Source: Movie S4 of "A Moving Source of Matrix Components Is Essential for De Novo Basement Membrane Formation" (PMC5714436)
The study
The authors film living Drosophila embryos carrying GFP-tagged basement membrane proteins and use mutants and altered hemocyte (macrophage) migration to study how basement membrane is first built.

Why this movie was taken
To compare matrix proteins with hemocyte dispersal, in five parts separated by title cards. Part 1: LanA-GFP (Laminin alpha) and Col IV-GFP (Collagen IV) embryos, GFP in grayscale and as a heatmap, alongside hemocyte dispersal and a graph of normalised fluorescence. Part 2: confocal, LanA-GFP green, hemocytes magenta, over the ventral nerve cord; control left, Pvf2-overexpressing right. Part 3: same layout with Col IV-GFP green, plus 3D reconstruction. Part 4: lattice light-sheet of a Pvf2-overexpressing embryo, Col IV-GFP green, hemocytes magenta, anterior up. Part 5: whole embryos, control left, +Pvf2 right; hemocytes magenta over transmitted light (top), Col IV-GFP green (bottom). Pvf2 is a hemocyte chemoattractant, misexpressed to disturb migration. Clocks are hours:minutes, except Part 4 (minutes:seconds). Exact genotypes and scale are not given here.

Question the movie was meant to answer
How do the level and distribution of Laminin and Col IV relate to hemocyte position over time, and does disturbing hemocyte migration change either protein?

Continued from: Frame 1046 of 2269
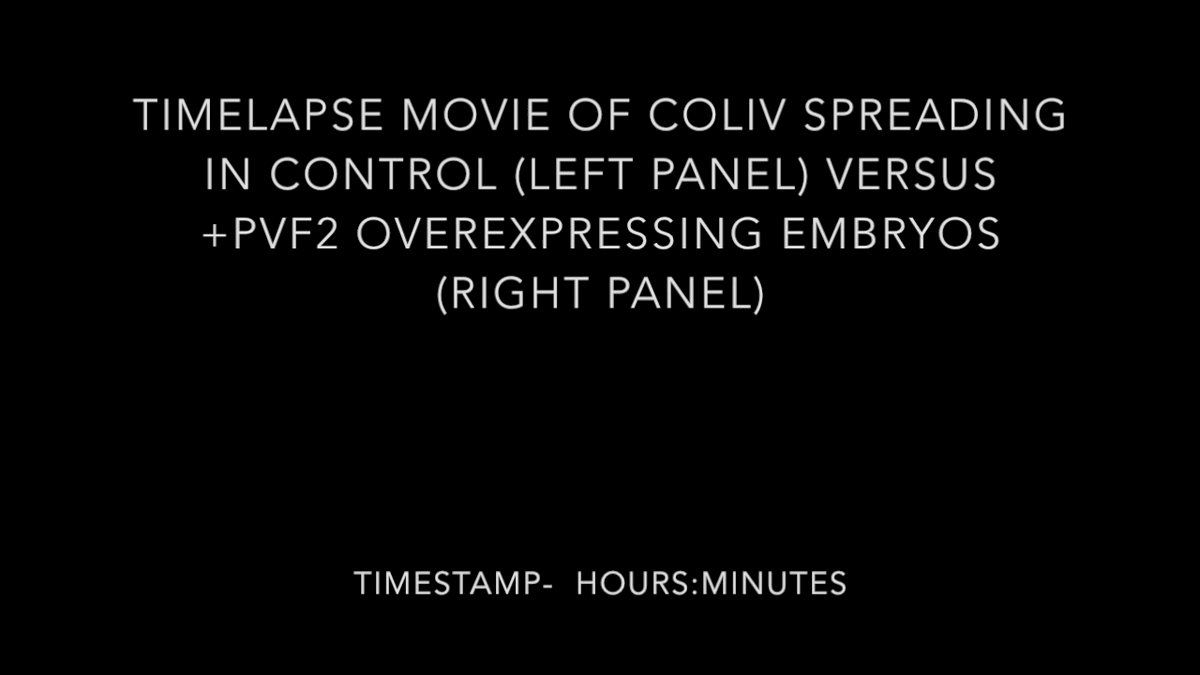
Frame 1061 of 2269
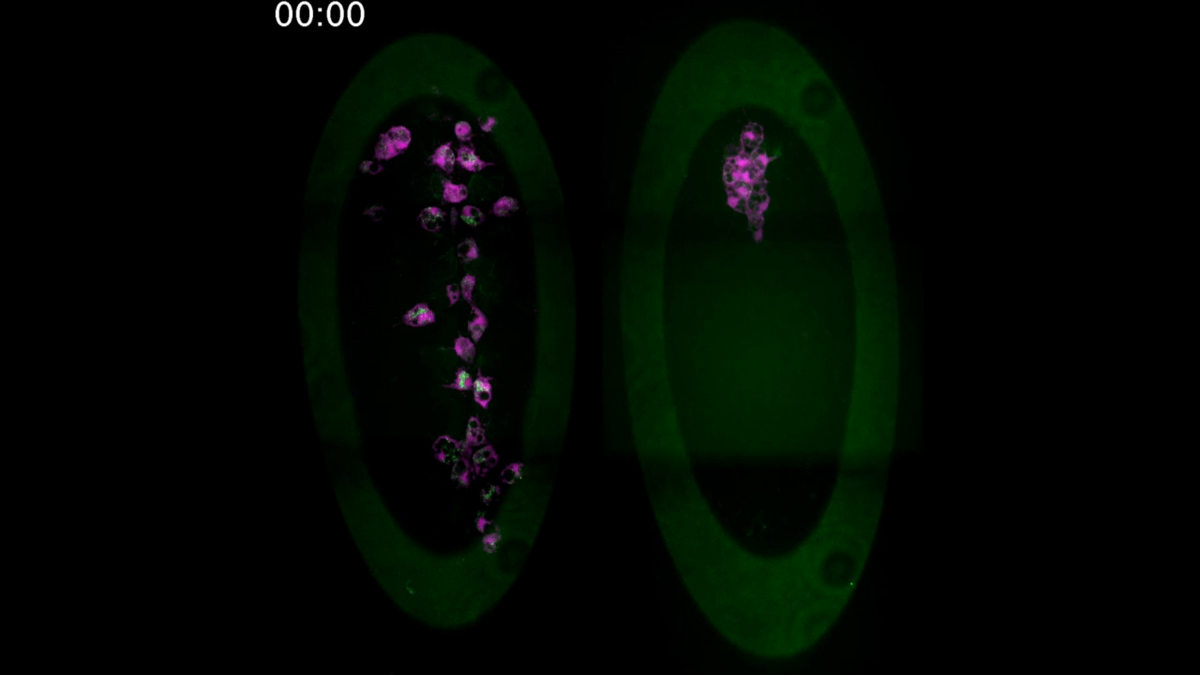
Collagen IV is still mostly held within its producers, with almost none assembled on the nerve cord. In the control, hemocytes already form a nearly continuous midline file from head to tail, and Col IV-GFP appears as specks and patches within or against many of them, brightest in a few toward the rear. This is probably protein in the secretory pathway, though some could be freshly released or taken back up. The dark, round holes in many cells are probably phagosomes holding apoptotic corpses.

In the Pvf2 embryo the visible hemocytes are packed into one anterior clump, with only wisps of Col IV beside it and no clear network behind. The diffuse mid-body haze has straight edges, so it is background, not spreading collagen.

LanA already lined cell-free surfaces when the control file reached only mid-body, so this supports Collagen IV assembling later, although brightness cannot be compared between proteins. The clock is still 00:00, so its spread remains untested.

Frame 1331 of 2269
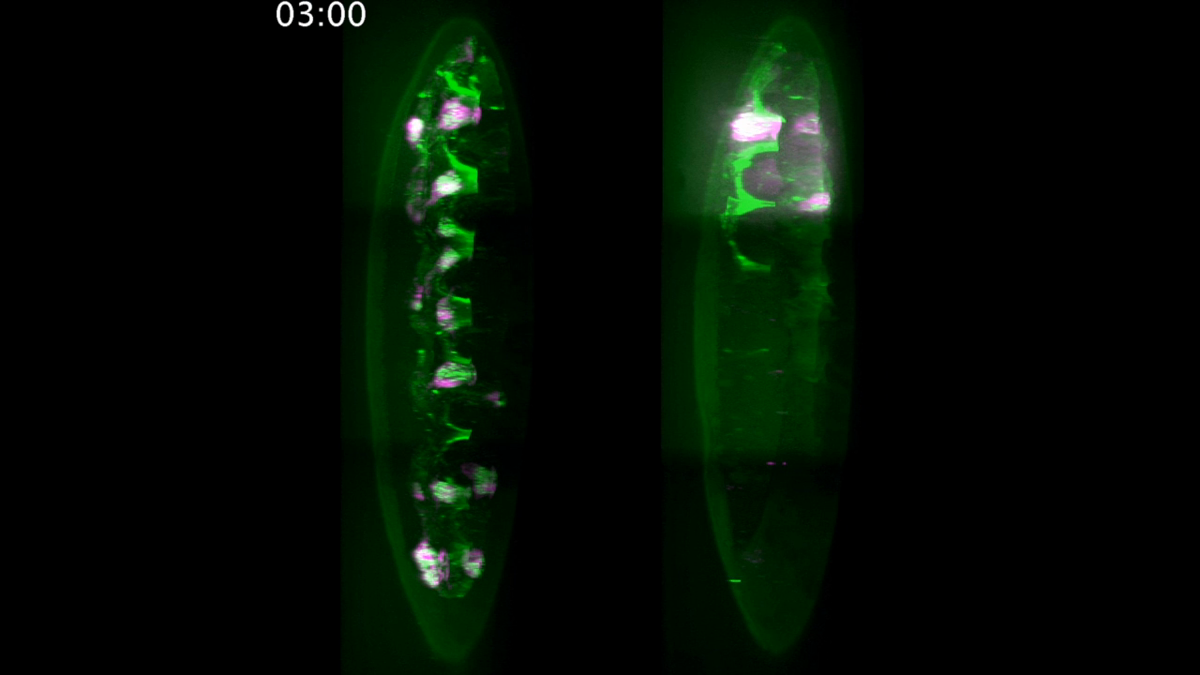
Collagen IV is assembling where hemocytes are, and the nerve cord they fail to reach stays nearly bare. In the control, midline strands appear between hemocytes by about 00:45, then thicken and branch sideways as the cells disperse, forming a head-to-tail network by 03:00. In the Pvf2 embryo, strands appear beside the anterior clump from about 01:00, and one extends backward and fades. A few hemocytes reach one side by about 02:00, and by 02:45 a weak sheet runs along that side past them to about mid-body, so some Collagen IV travels, but not far.

The clock then stops while the reconstruction turns. Collagen IV forms repeated arches along the whole control cord, probably lining its segmental dorsoventral channels; the Pvf2 embryo has only a few anterior ones.

Unlike LanA, Collagen IV therefore seems to need evenly distributed hemocytes. The earlier inference of wide body-cavity spread now looks weaker, since dispersed cells could have supplied it locally. Lower hemocyte number or a slightly younger Pvf2 embryo could contribute.

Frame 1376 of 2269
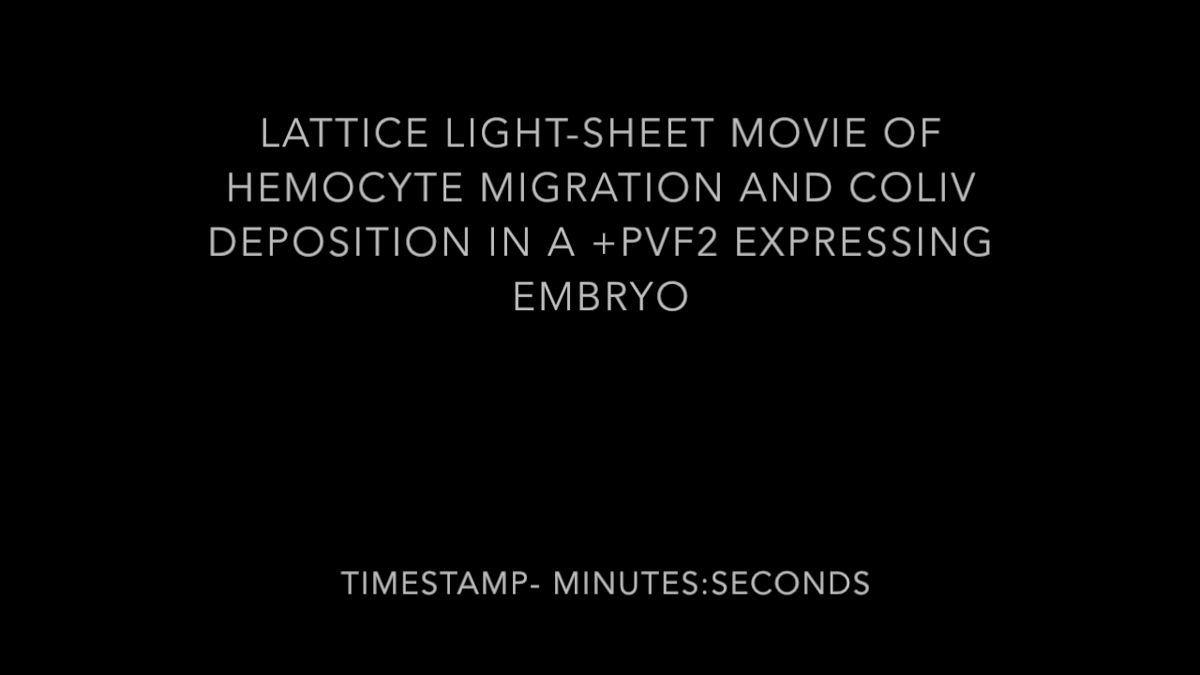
Collagen IV in the Pvf2 embryo stays confined near the hemocytes through the whole imaged depth of the nerve cord. The clock holds at 03:00 while the reconstructions turn, so nothing develops, but the new angles make a simple focus difference an unlikely reason for the bare posterior cord. Control hemocytes sit in or beside Collagen IV arches from head to tail, with fine threads reaching sideways. In the Pvf2 embryo, one strong arch adjoins the anterior clump, a fainter one follows, and a lateral strand runs back from a few hemocytes and fades. Some Collagen IV therefore extends beyond its probable source, although a stitching boundary near the clump exaggerates the drop in brightness.

The lattice light-sheet title card then introduces a faster view of a Pvf2 embryo. It could show whether newly arriving hemocytes are followed by local Collagen IV deposition, which these hours-long sequences only imply.

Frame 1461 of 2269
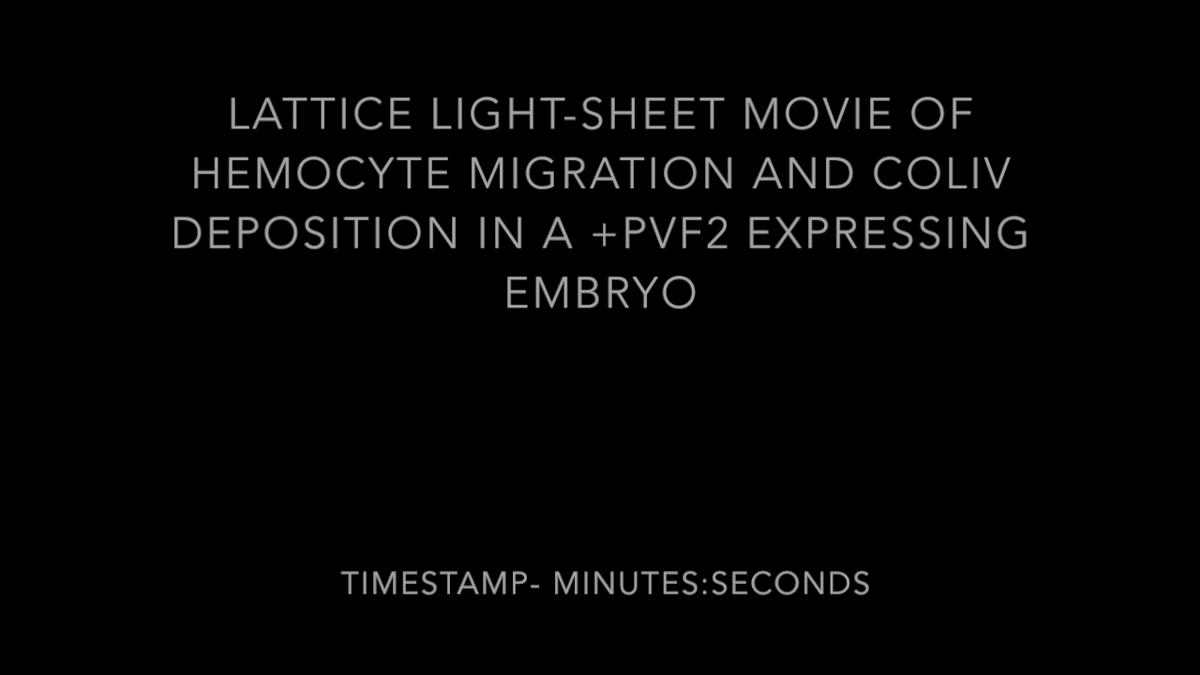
No embryo has appeared yet: the lattice light-sheet title card stays up throughout and is now fading, so whether hemocytes leave Collagen IV behind as they move is still untested.

The change of clock to minutes and seconds matters because, from other work, embryonic hemocytes crawl a few micrometres per minute, roughly a cell length in several minutes. Sampling at that pace could follow a single cell and the surface beneath it. If hemocytes deposit Collagen IV locally, strands should appear or brighten where a cell has just been and stay after it leaves, while surfaces ahead of it stay bare. If Collagen IV arrives through the body cavity, surfaces should brighten whether or not a cell has passed. Signal that travels with a hemocyte would instead be cargo inside it, and strands that shift with the cell could be existing matrix being pulled. This part has no control embryo beside it.

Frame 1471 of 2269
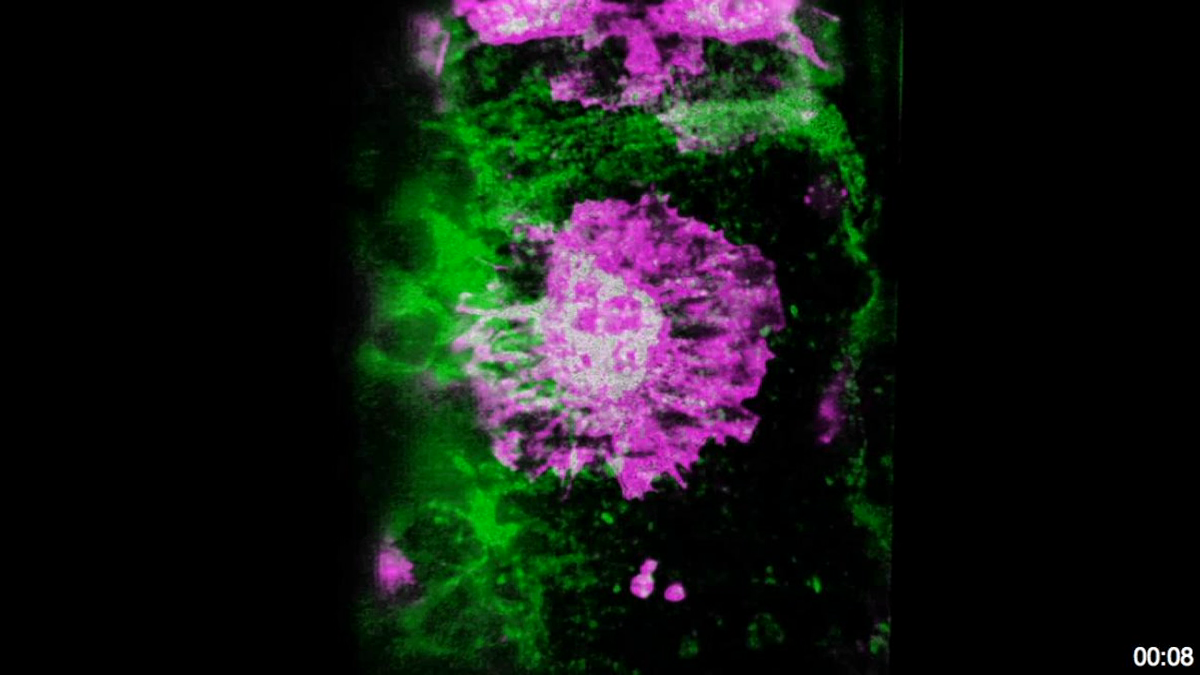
A single hemocyte has spread into a thin, ruffled lamella behind the anterior group, on a surface that holds little assembled Collagen IV. Col IV-GFP fills the middle of this cell around unlabelled gaps, probably the nucleus or phagosomes. That fits new collagen being folded in the endoplasmic reticulum, so this cell is probably a source as well as a migrant.

Outside the cell, Collagen IV is uneven. A fibrous mesh lies between it and the anterior hemocytes and a broader sheet runs along one flank, while the surface toward the tail and the opposite flank has mostly scattered puncta. This could be matrix left along the path already taken, but earlier cells or short-range spread could also explain it, and the route was not filmed.

Over eight seconds only the fine protrusions at the edge reshape, as actin-driven lamellae do. The matrix does not visibly change, so deposition is still untested.

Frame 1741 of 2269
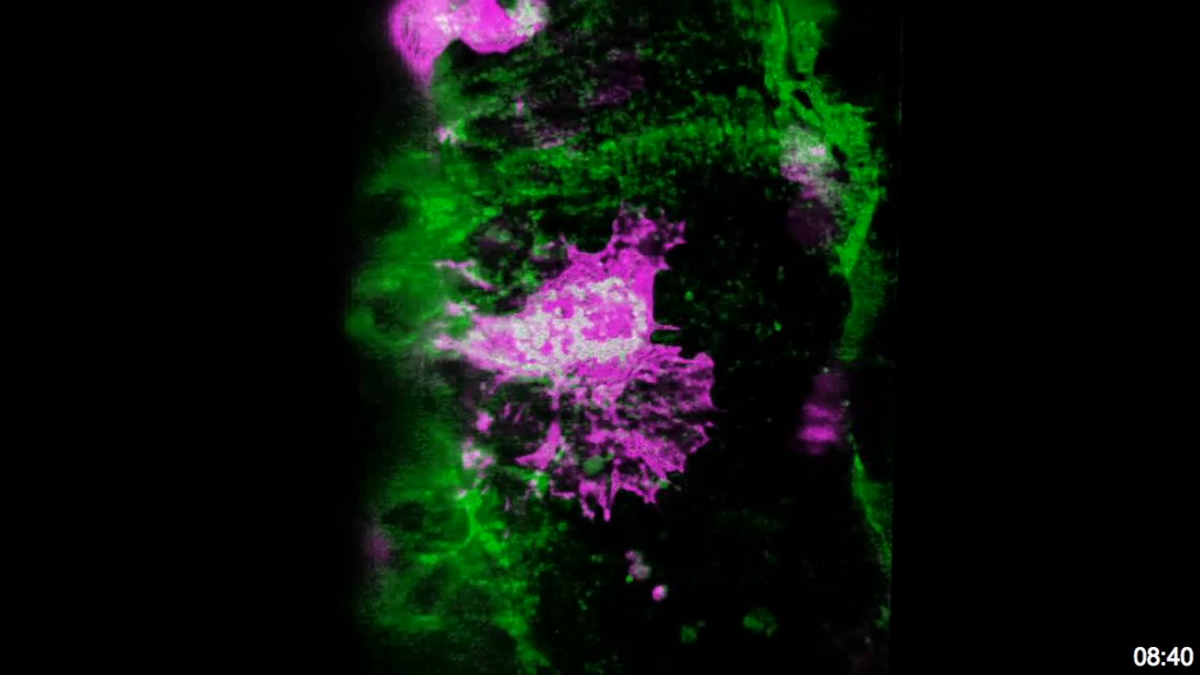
The hemocyte meets its neighbours and probes its surroundings without travelling. From about 01:20 its lamella and protrusions from the anterior hemocytes join, while it withdraws from the Collagen IV-poor side. By about 03:04 the cells have parted and its spread area is down by roughly 40%. This fits the contact repulsion that disperses hemocytes (PMC4398973), though one collision cannot prove it. The lamella re-extends as a very thin sheet by 05:28, narrows to a forked protrusion toward the bare side by 07:04 and retracts by 08:40, while the cell body stays almost in place. Its other side stays over the Collagen IV-rich sheet, perhaps held by integrin adhesions.

Col IV-GFP persists around the cell's probable nucleus in a granular network that fits endoplasmic reticulum cargo. Yet surfaces uncovered by the lamella carry only puncta, so brief contact leaves no visible sheet; deposition may be slower or below detection. Matrix at the far flank brightens by about a third after 02:56, but the tissue shifts then, so it may have moved into view.

The anterior hemocytes withdraw from a fibrous band, which remains behind. This shows the band is extracellular matrix that outlasts cell contact, though not which cell made it.

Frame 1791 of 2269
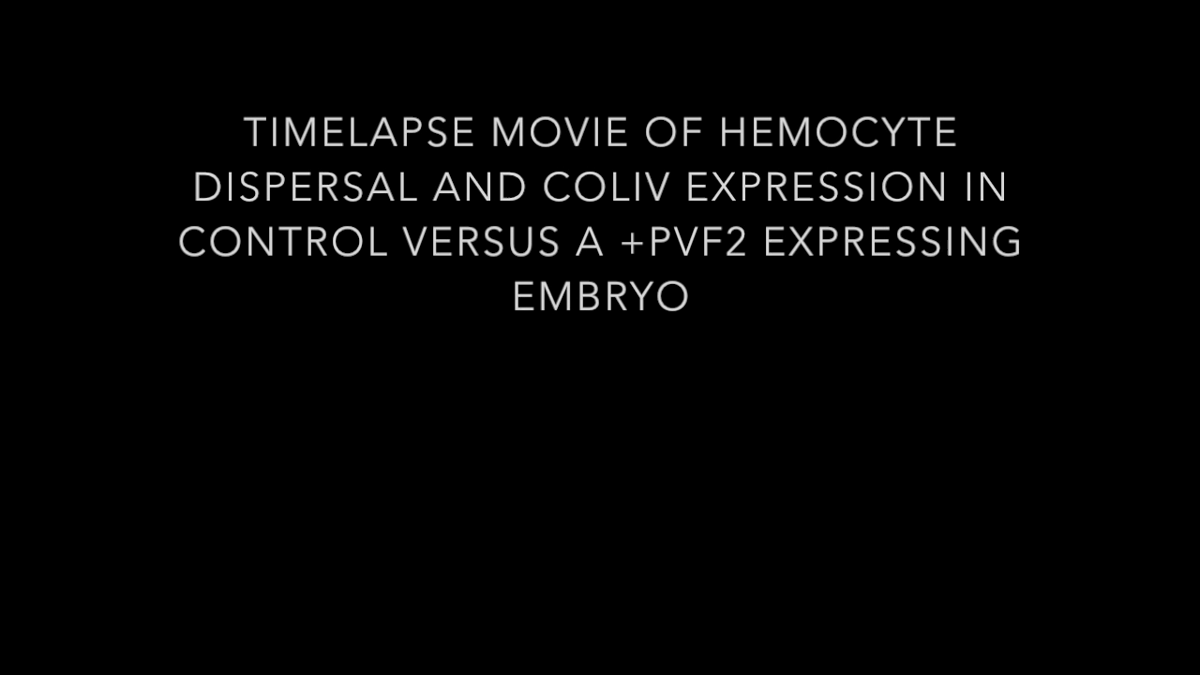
The hemocyte keeps probing without migrating. From 08:40 to 09:52 its lamella fans out again toward the tail and the Collagen IV-poor flank, then thins into radial spikes, probably actin bundles left as the sheet between them withdraws. The cell body barely moves. Its arm over the Collagen IV-rich sheet narrows and partly shortens, so any adhesion there is not permanent. Col IV-GFP stays in a granular network around the probable nucleus, while the surrounding matrix shows no clear growth or deformation. In about ten minutes this part therefore shows a probable Collagen IV producer, but no deposition event.

The title card now returns to whole embryos, control beside Pvf2. Hours-long imaging can test whether Collagen IV poverty far from hemocytes extends beyond the nerve cord, and whether it is permanent or only a delay that late-dispersing hemocytes or another source, such as fat body, eventually make up.

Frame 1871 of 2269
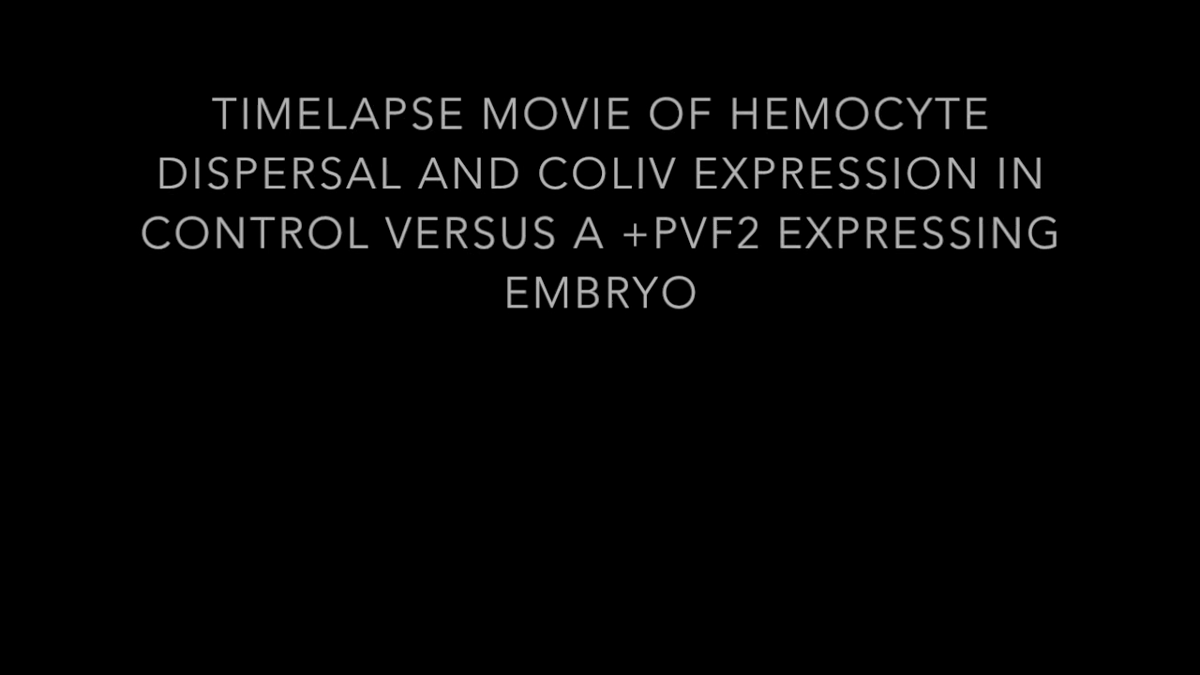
No embryo has appeared yet: the title card stays up throughout and is now fading, so whether the Pvf2 embryo lacks Collagen IV beyond the nerve cord, and whether it ever catches up, remains untested.

The whole-embryo view can separate two effects that the nerve cord views could not. If trapped hemocytes still secrete normally, Collagen IV should be concentrated around them and scarce elsewhere. If Pvf2 instead reduces hemocyte number or output, Collagen IV should be weak everywhere, including beside the cells. Transmitted light should also allow stage matching by germ-band retraction and gut shape within this pair, though it cannot settle whether the separate Pvf2 embryo of the nerve cord views was younger. The central midgut signal should be discounted in both embryos, since yolk autofluorescence probably contributes there.

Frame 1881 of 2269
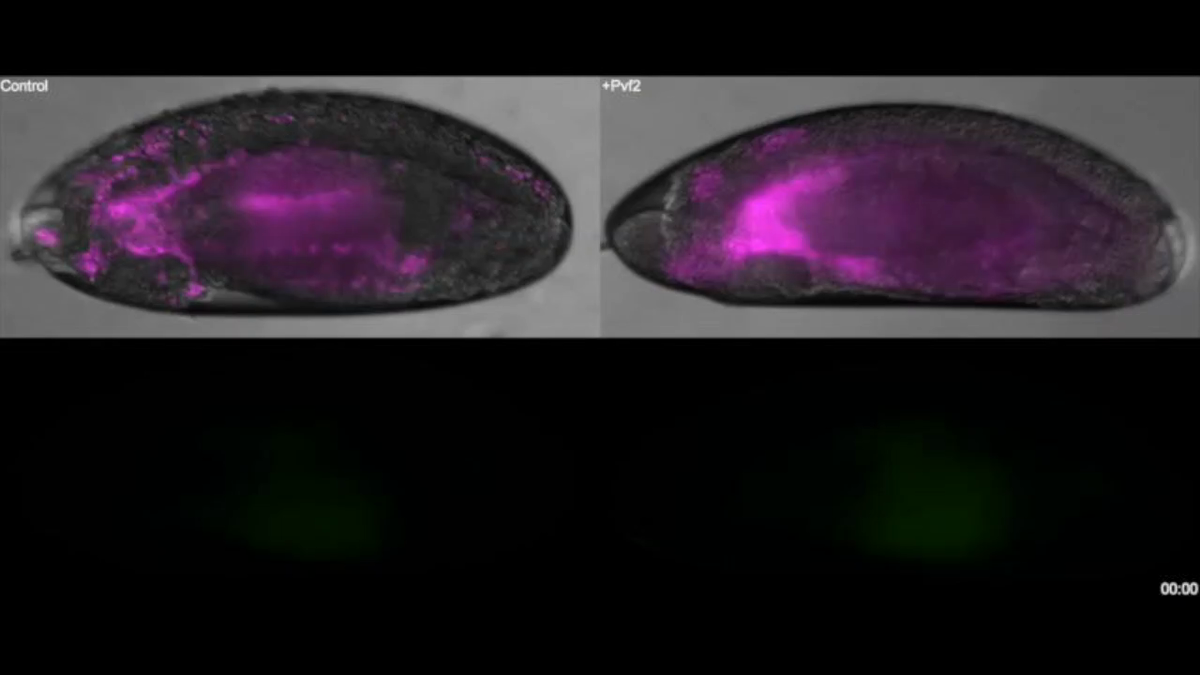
Hemocytes have started to disperse in the control but are largely held at the anterior in the Pvf2 embryo, before either has much Collagen IV. In the control, separate macrophages occupy the head and line the probable ventral edge from both head and tail, leaving a gap mid-body. In the Pvf2 embryo a dense mass wraps the anterior end of the yolk, with a few patches in the head and almost none at the tail. Excess Pvf2 has probably overridden the normal guidance cues, though reduced hemocyte survival or number cannot be excluded.

Both germ bands look retracted, so the stages seem roughly matched, around 13. Col IV-GFP shows only a faint central glow, about twice as bright in the Pvf2 embryo, which probably comes from yolk rather than matrix. The diffuse central signal in the hemocyte channel probably also comes from yolk. Outside the yolk both embryos are almost dark, so a later difference there should be informative, whereas the centre of the Pvf2 embryo starts brighter and must be discounted.

